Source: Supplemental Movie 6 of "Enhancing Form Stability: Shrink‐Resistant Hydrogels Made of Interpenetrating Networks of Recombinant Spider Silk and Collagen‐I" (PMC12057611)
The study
The authors mix the spider silk protein eADF4(C16)-RGD with rat tail collagen-I to form composite hydrogels, embed fibroblasts, myoblasts or human heart muscle cells derived from induced pluripotent stem cells (hiPSC-cardiomyocytes), and test construct size, mechanics and cell behaviour.

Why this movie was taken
It belongs to the group of movies (5 to 8) cited for long-term culture of cardiac constructs. These are free-floating 25 µl gel drops with 25 million hiPSC-cardiomyocytes per ml in 10 mg/ml silk and 1.6 mg/ml collagen-I, without external stimulation. The related figure shows days 28, 56 and 98; which day this movie shows is not stated. Two greyscale transmitted-light panels lie side by side, with no fluorescent marker evident. They look like different magnifications, but this is not stated, nor whether both show the same construct. No clock, scale bar or frame interval is given.

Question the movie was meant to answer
Does the construct show any movement of its own at this stage of culture, and if so, where and in what pattern over time?

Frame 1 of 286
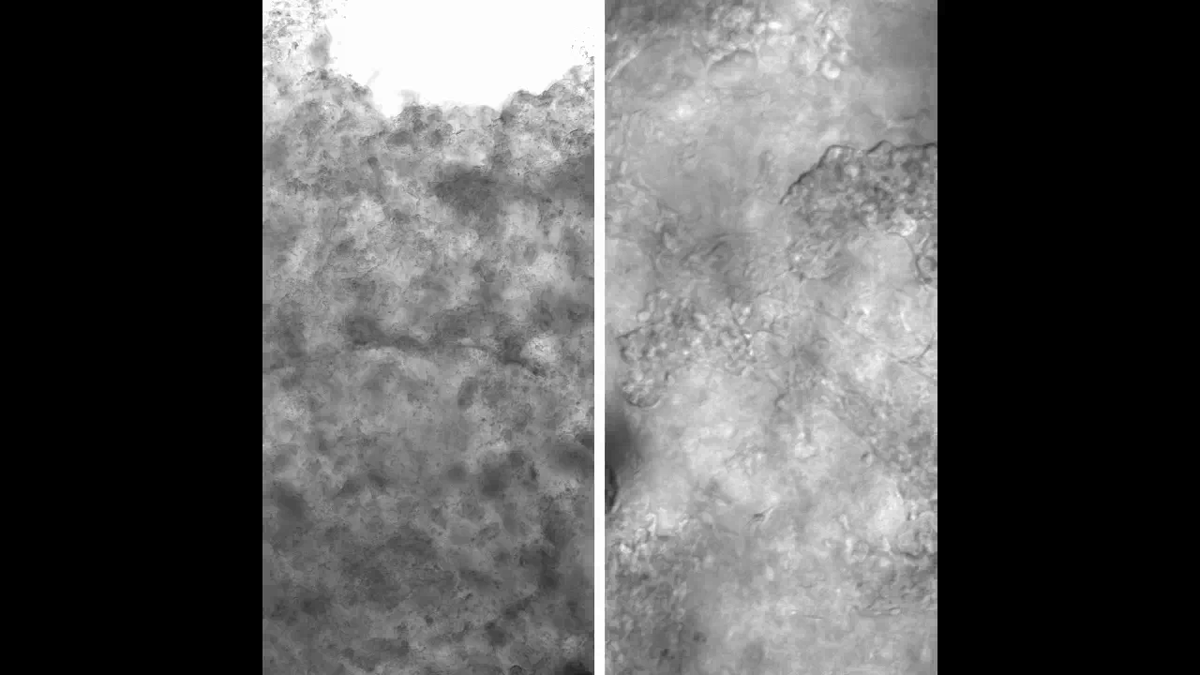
The hiPSC-cardiomyocytes here live inside a free-floating drop of spider silk protein and collagen-I, which they can grip through integrins: the silk carries RGD motifs and collagen offers its own binding sites. Such cells, being immature, usually fire spontaneously. Each action potential lets calcium in, the sarcoplasmic reticulum adds more, and myosin pulls on actin until the calcium is pumped away and the cell relaxes. Where gap junctions link neighbours, the beat spreads and a region shortens together; where gel separates clusters, each may keep its own rhythm or be tugged passively through the matrix. With no external pacing, any regular twitch would have to come from the cells' own pacemaking, so the movie tests whether that activity and its coupling persist in culture.

At this instant the construct is a dense, uneven tissue-gel composite, with a ragged margin against clear medium in one view. In the apparently closer view, granular clumps of small rounded bodies, probably cell clusters, sit in smoother, translucent material that is probably mostly matrix, crossed by thin strands that could be cell processes or fibre bundles. Without a marker, cells, debris and silk aggregates cannot be firmly separated, and a single frame cannot reveal whether anything is contracting.

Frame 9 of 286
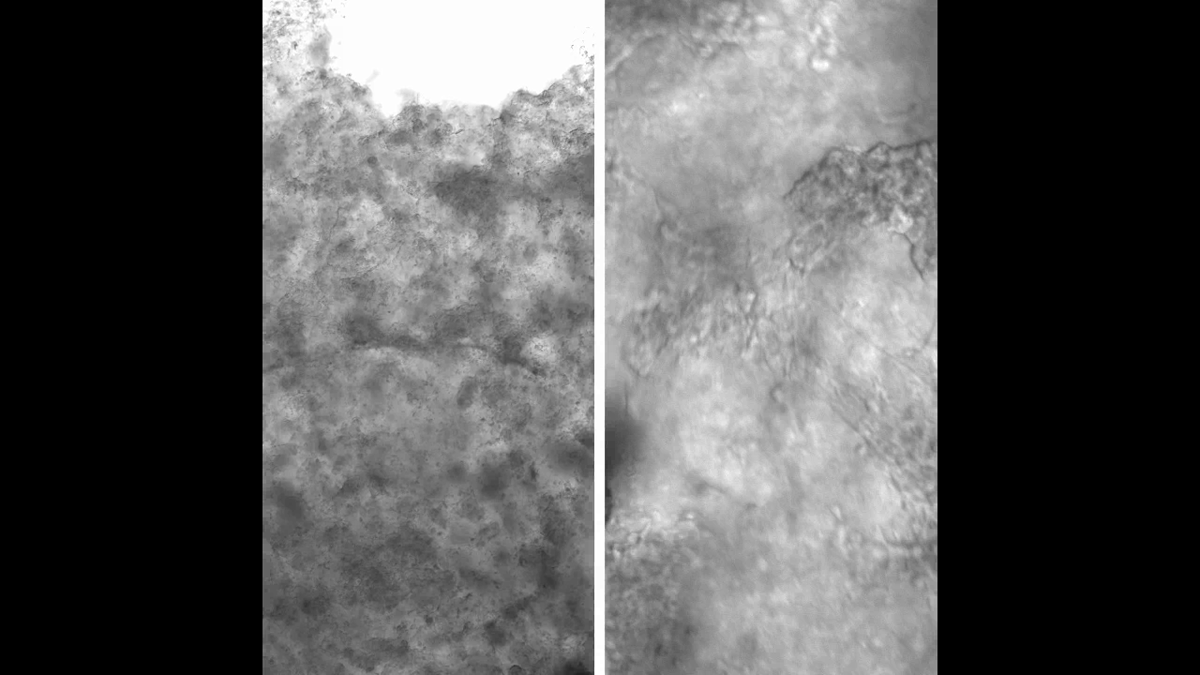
The cardiomyocytes in the closer view have begun a contraction: from about frame 3 part of the tissue is pulled out of place, and at frame 9 it is still moving fast. The granular clump left of centre loses its rounded outline as its lower edge draws toward the upper clump, and its small bodies streak along the path of travel. The upper clump shifts much less, while bright bodies above it move the opposite way sideways. The tissue therefore deforms internally as well as being displaced as a whole. Actomyosin shortening in coupled cells would do this, dragging passive neighbours through the silk-collagen network, so the clump that moves need not be the one generating force.

Much of the tissue also blurs, as expected when it moves quickly during exposure; travel through the focal plane could add to this. Tissue at the construct margin in the other view shows no clear movement. The displaced tissue has not yet recoiled, so a beat, let alone a rhythm, is unproven.

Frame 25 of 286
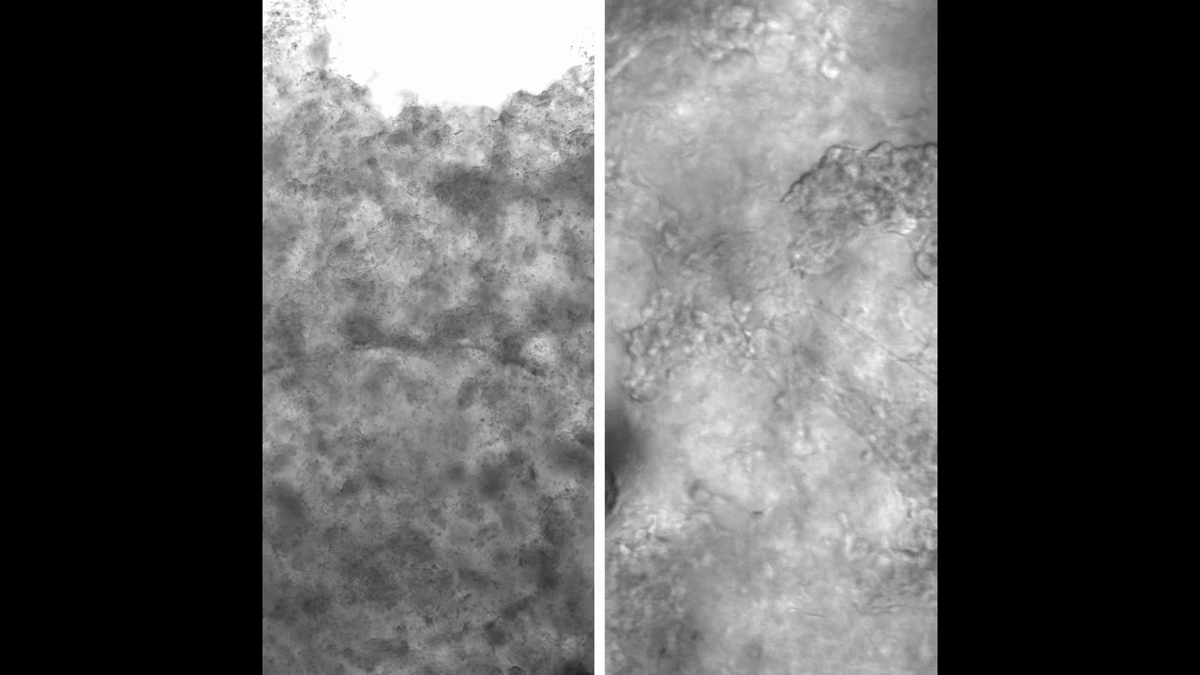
The cardiomyocytes complete most of one twitch and relax. In the closer view, the left granular clump creeps further toward the upper clump until about frame 15, pauses near that limit, then falls back, slowly at first and fastest around frame 20. By now its rounded outline and separate small bodies have returned. Relaxation probably follows calcium removal by SERCA and sodium-calcium exchange: myosin lets go of actin, and the stretched cells and silk-collagen network spring back. Such recoil suggests largely elastic deformation, not remodelling or lasting drift.

The slanted streaking returns during the backward movement and fades at the pause, so it follows the speed of the tissue rather than the shape of its cells. The upper clump and thin strands shift less, so the strain remains uneven. The tissue at the margin stays still through this twitch and makes only a first small shift at frame 25. If the panels are separate recordings, its stillness is no control. A rhythm needs a second cycle.

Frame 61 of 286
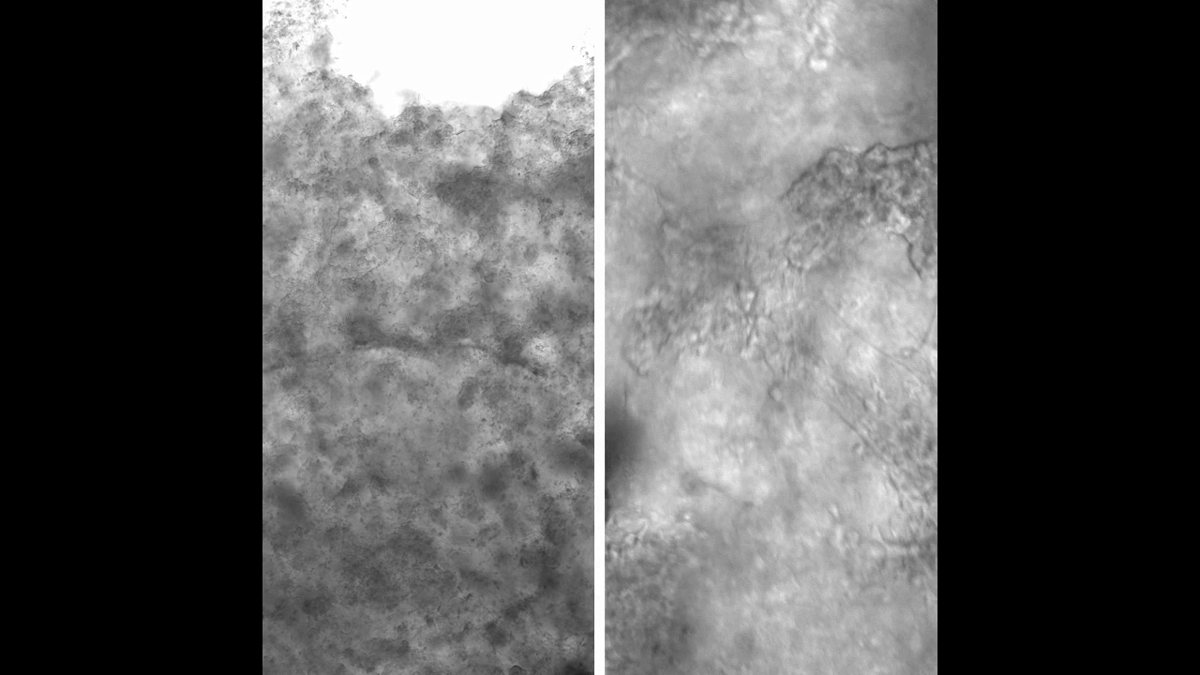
The cardiomyocytes in both views now contract, and each view keeps its own time. At the margin, tissue starts to move at frame 25. The edge draws inward until about frame 35, deeper tissue then moves up to meet it, and both return by about frame 60. The distance between them shortens by only about 1.5%, a small but coordinated beat.

In the closer view, the shared sideways recoil carries the whole region slightly past its resting place by frame 29. The tissue then creeps back by ever smaller steps until about frame 51. During this near-rest the cells' pacemaking probably brings them back to threshold, through pacemaker and calcium currents and calcium leaking from the sarcoplasmic reticulum; beating hiPSC-cardiomyocytes more often express pacemaking calcium channels than quiescent ones [PMC8699770]. A second contraction starts near frame 53, about 50 frames after the first. The left granular clump is again pulled toward the upper clump along its earlier path, while a bright body near the upper clump moves the opposite way sideways, so the same connections are probably loaded. One interval cannot establish regularity.

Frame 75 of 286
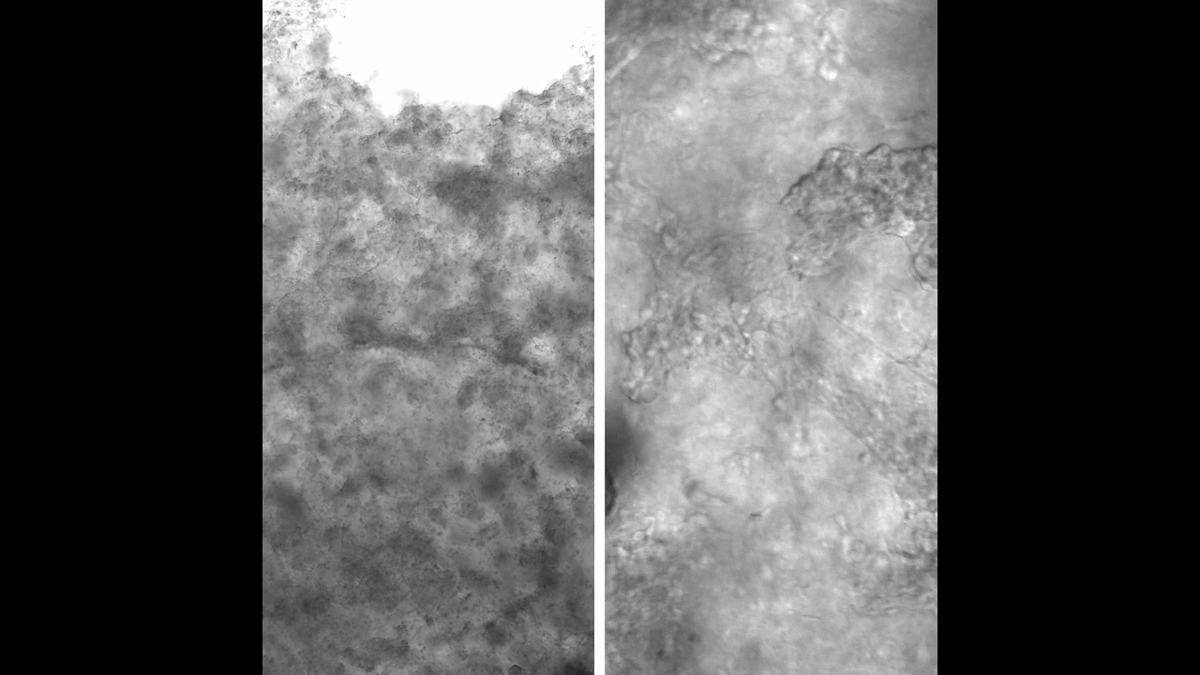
The cardiomyocytes in the closer view finish a second contraction and relax, so the twitch repeats as a whole cycle. The left granular clump slows and sharpens near its limit around frames 63 to 66, then begins to fall back by about frame 69 and moves quickly through frame 73. By frame 75 its rounded lower edge and separate bodies are back. The first twitch had the same pause and delayed, rapid return. The peaks are 50 frames apart, close to the onset spacing, which fits stereotyped calcium release and removal but is still only one interval.

The recoil is graded: the clump's lower edge travels farthest, while a small ring-like body below it and a small dark body farther down each fall somewhat less than half as far. Tissue at the lower left falls least. The elastic silk-collagen network and its cells probably share a local load unevenly, though this cannot identify which cells pull. Tissue at the margin is at rest between beats.

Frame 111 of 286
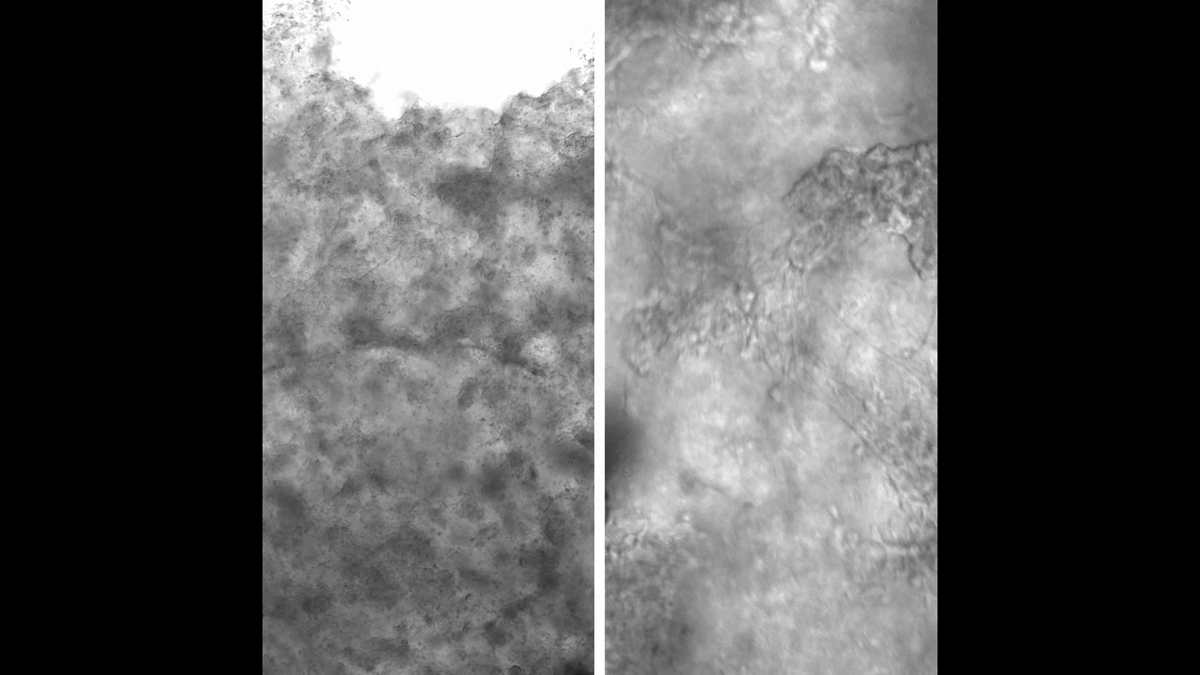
The cardiomyocytes of the closer view fire a third time, so the beat now looks rhythmic. After its recoil the tissue ends slightly past its resting place at about frame 80, creeps back through frame 101, and moves again from about frame 103. The three onsets lie about 50 frames apart. With no external pacing, this near-constant interval fits pacemaking cells that recover and reach threshold again each time; handling or medium flow would be unlikely to repeat so evenly. By frame 111 the lower edge of the left granular clump is again drawn up near its earlier limit, while bright bodies beside and above the upper clump shift the opposite way sideways. Tissue from two sides thus converges, though the force-generating cells remain unidentified. Fine detail lower down fades with the movement.

Tissue at the margin contracts a second time. Its edge starts inward at frame 89, stays drawn in from about frame 95 to 103 with deeper tissue moving up to meet it, and is well into its return by 111. This beat comes about 64 frames after the margin's first, so this tissue has a longer interval than the closer view.

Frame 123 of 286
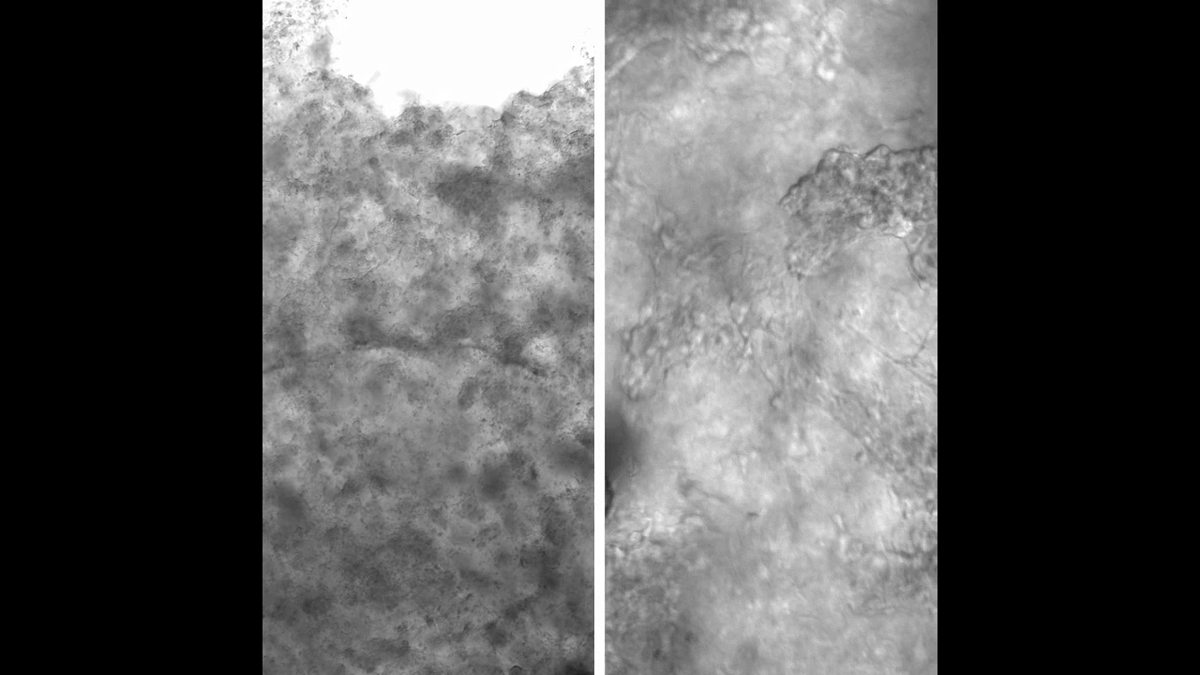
The cardiomyocytes of the closer view hold their third contraction briefly and then relax, giving a third peak that supports a steady rhythm. The left granular clump creeps the last little way toward the upper clump and stays near its limit from about frame 113 to 117. It starts back by 119, moves fastest near 121, and is close to its resting place by 123. The peaks fall near frames 15, 65 and 115, so the two intervals are equal, as expected if one pacemaking source, or a well-coupled group, drives each beat.

As the clump recoils, bright bodies beside and above the upper clump shift back the opposite way sideways. The tissue from both sides separates again, probably as calcium falls and the stretched network releases stored elastic energy. Fine detail lower down is crisp at the peak and lost on either side of it, as motion blur would give.

Tissue at the margin meanwhile finishes its second relaxation, its edge easing outward most of the way by frame 123. The two views are therefore in different phases.

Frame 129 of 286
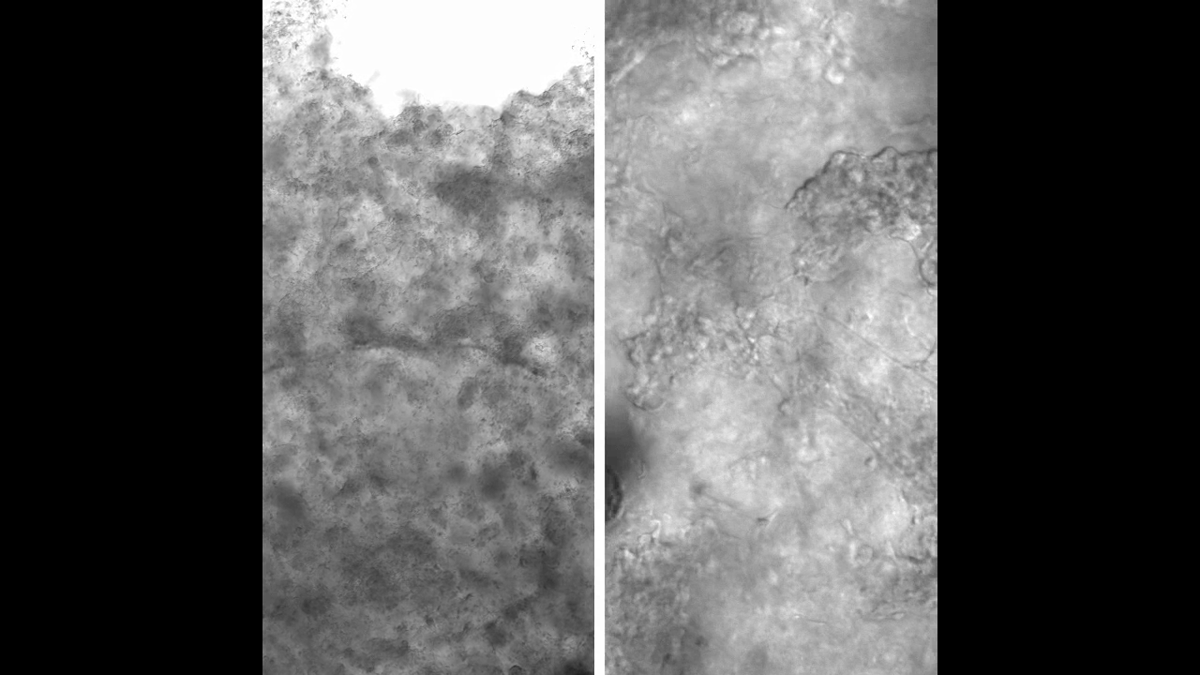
The cardiomyocytes are in the last part of their third relaxation, and the surrounding tissue of the closer view now moves largely as one piece. The lower edge of the left granular clump still travels somewhat farther than its neighbours up to about frame 125. After that the clump, the ring-like body below it, the upper clump and the tissue lower down all shift by similar steps in the same direction, sideways and slightly downward. By frame 129 this shared movement has carried them a little past the place where they rested before the beat.

Actomyosin tension in this region is probably nearly gone, so the overshoot is unlikely to be local recoil alone. A pull from cells beating elsewhere in the construct, or a swing of the floating drop, could produce it. Strands and small bodies sharpen as motion slows. Tissue at the margin is in the slow end of its own second relaxation.

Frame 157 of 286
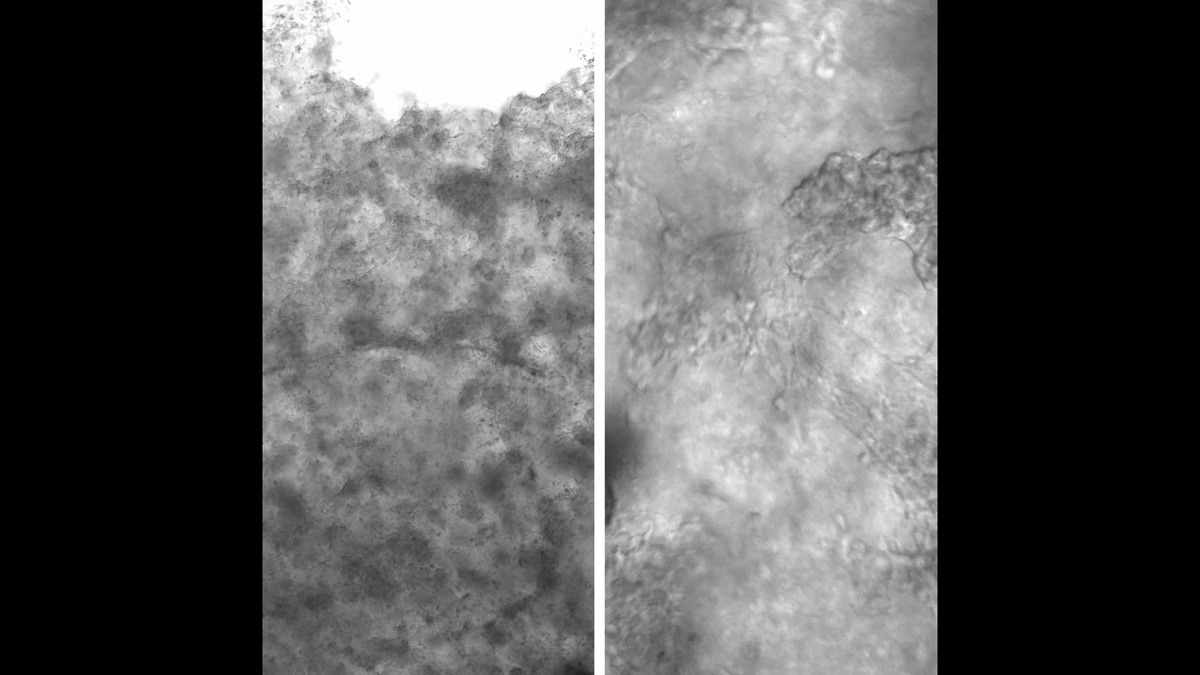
The cardiomyocytes of the closer view come close to rest and then start a fourth contraction, keeping the rhythm. The region reaches the end of its sideways swing at about frame 129 and then reverses, creeping back as one piece by shrinking steps until about frame 151. Such slow decay fits viscous drag in the silk-collagen network. Meanwhile pacemaker cells are probably depolarising toward threshold, which transmitted light cannot show.

The onset near frame 153 falls about 50 frames after the third. By frame 157 the left granular clump is streaked along its usual slanted path and its lower edge is drawn toward the upper clump. The ring-like body, the tissue below it and the bright bodies above the upper clump shift the opposite way sideways, so local strain and shared movement appear together at onset as well as during recoil.

Tissue at the margin starts its third contraction at about frame 151, roughly 63 frames after its second, and by 157 its edge is already drawn well inward. The two views happen to fire almost together here only because their different intervals bring them into step.

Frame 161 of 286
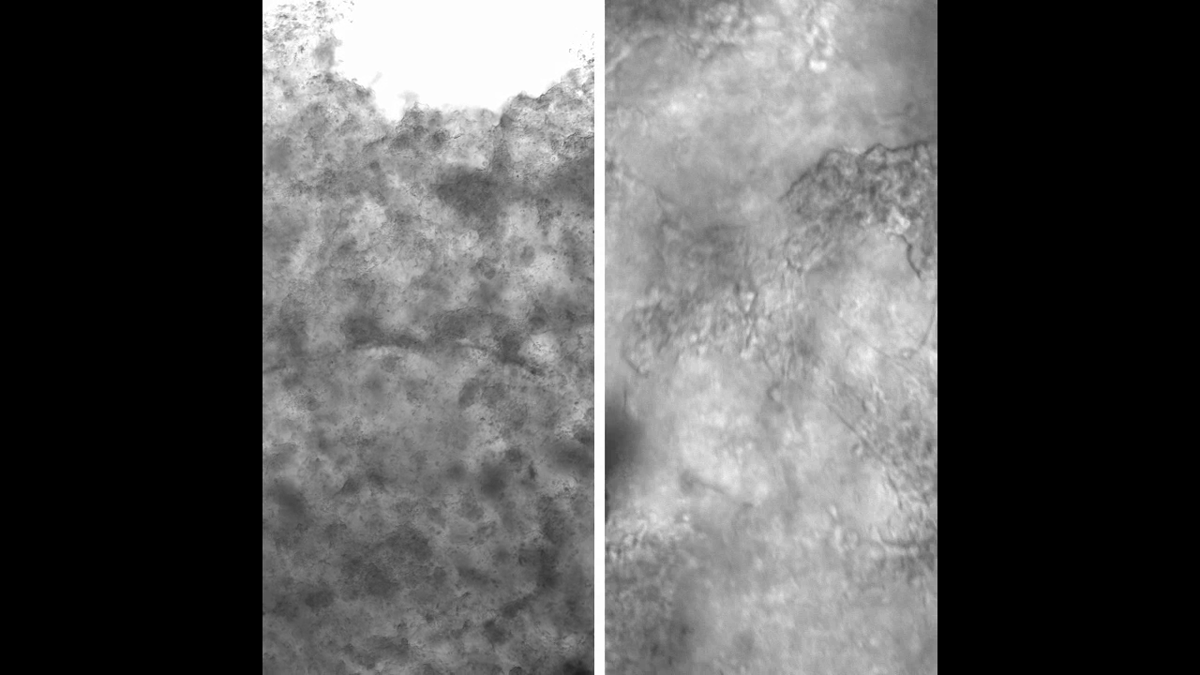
The cardiomyocytes of the closer view are in the fast part of their fourth contraction, roughly three quarters of the way to the limit of earlier beats. The left granular clump, the ring-like body and the tissue beneath it all move on toward the upper clump by similar large steps up to frame 161. Speed of shortening has therefore not yet clearly fallen, as expected while many cross-bridges are cycling and the silk-collagen network is not stretched enough to balance them.

Tissue below and beside the ring-like body, and the upper clump, shift upward by similar amounts and also sideways toward the left clump, which itself hardly moves sideways. Local shortening therefore continues on top of a shared displacement of the whole region. The upper clump's outline softens, so some motion is probably through the focal plane. The peak is not yet established.

At the margin, the edge reaches its inward limit by about frames 159 to 161 while deeper tissue is still moving up to meet it. The edge shortens first in this beat, which could reflect spread of activation inward or slow passive transmission.

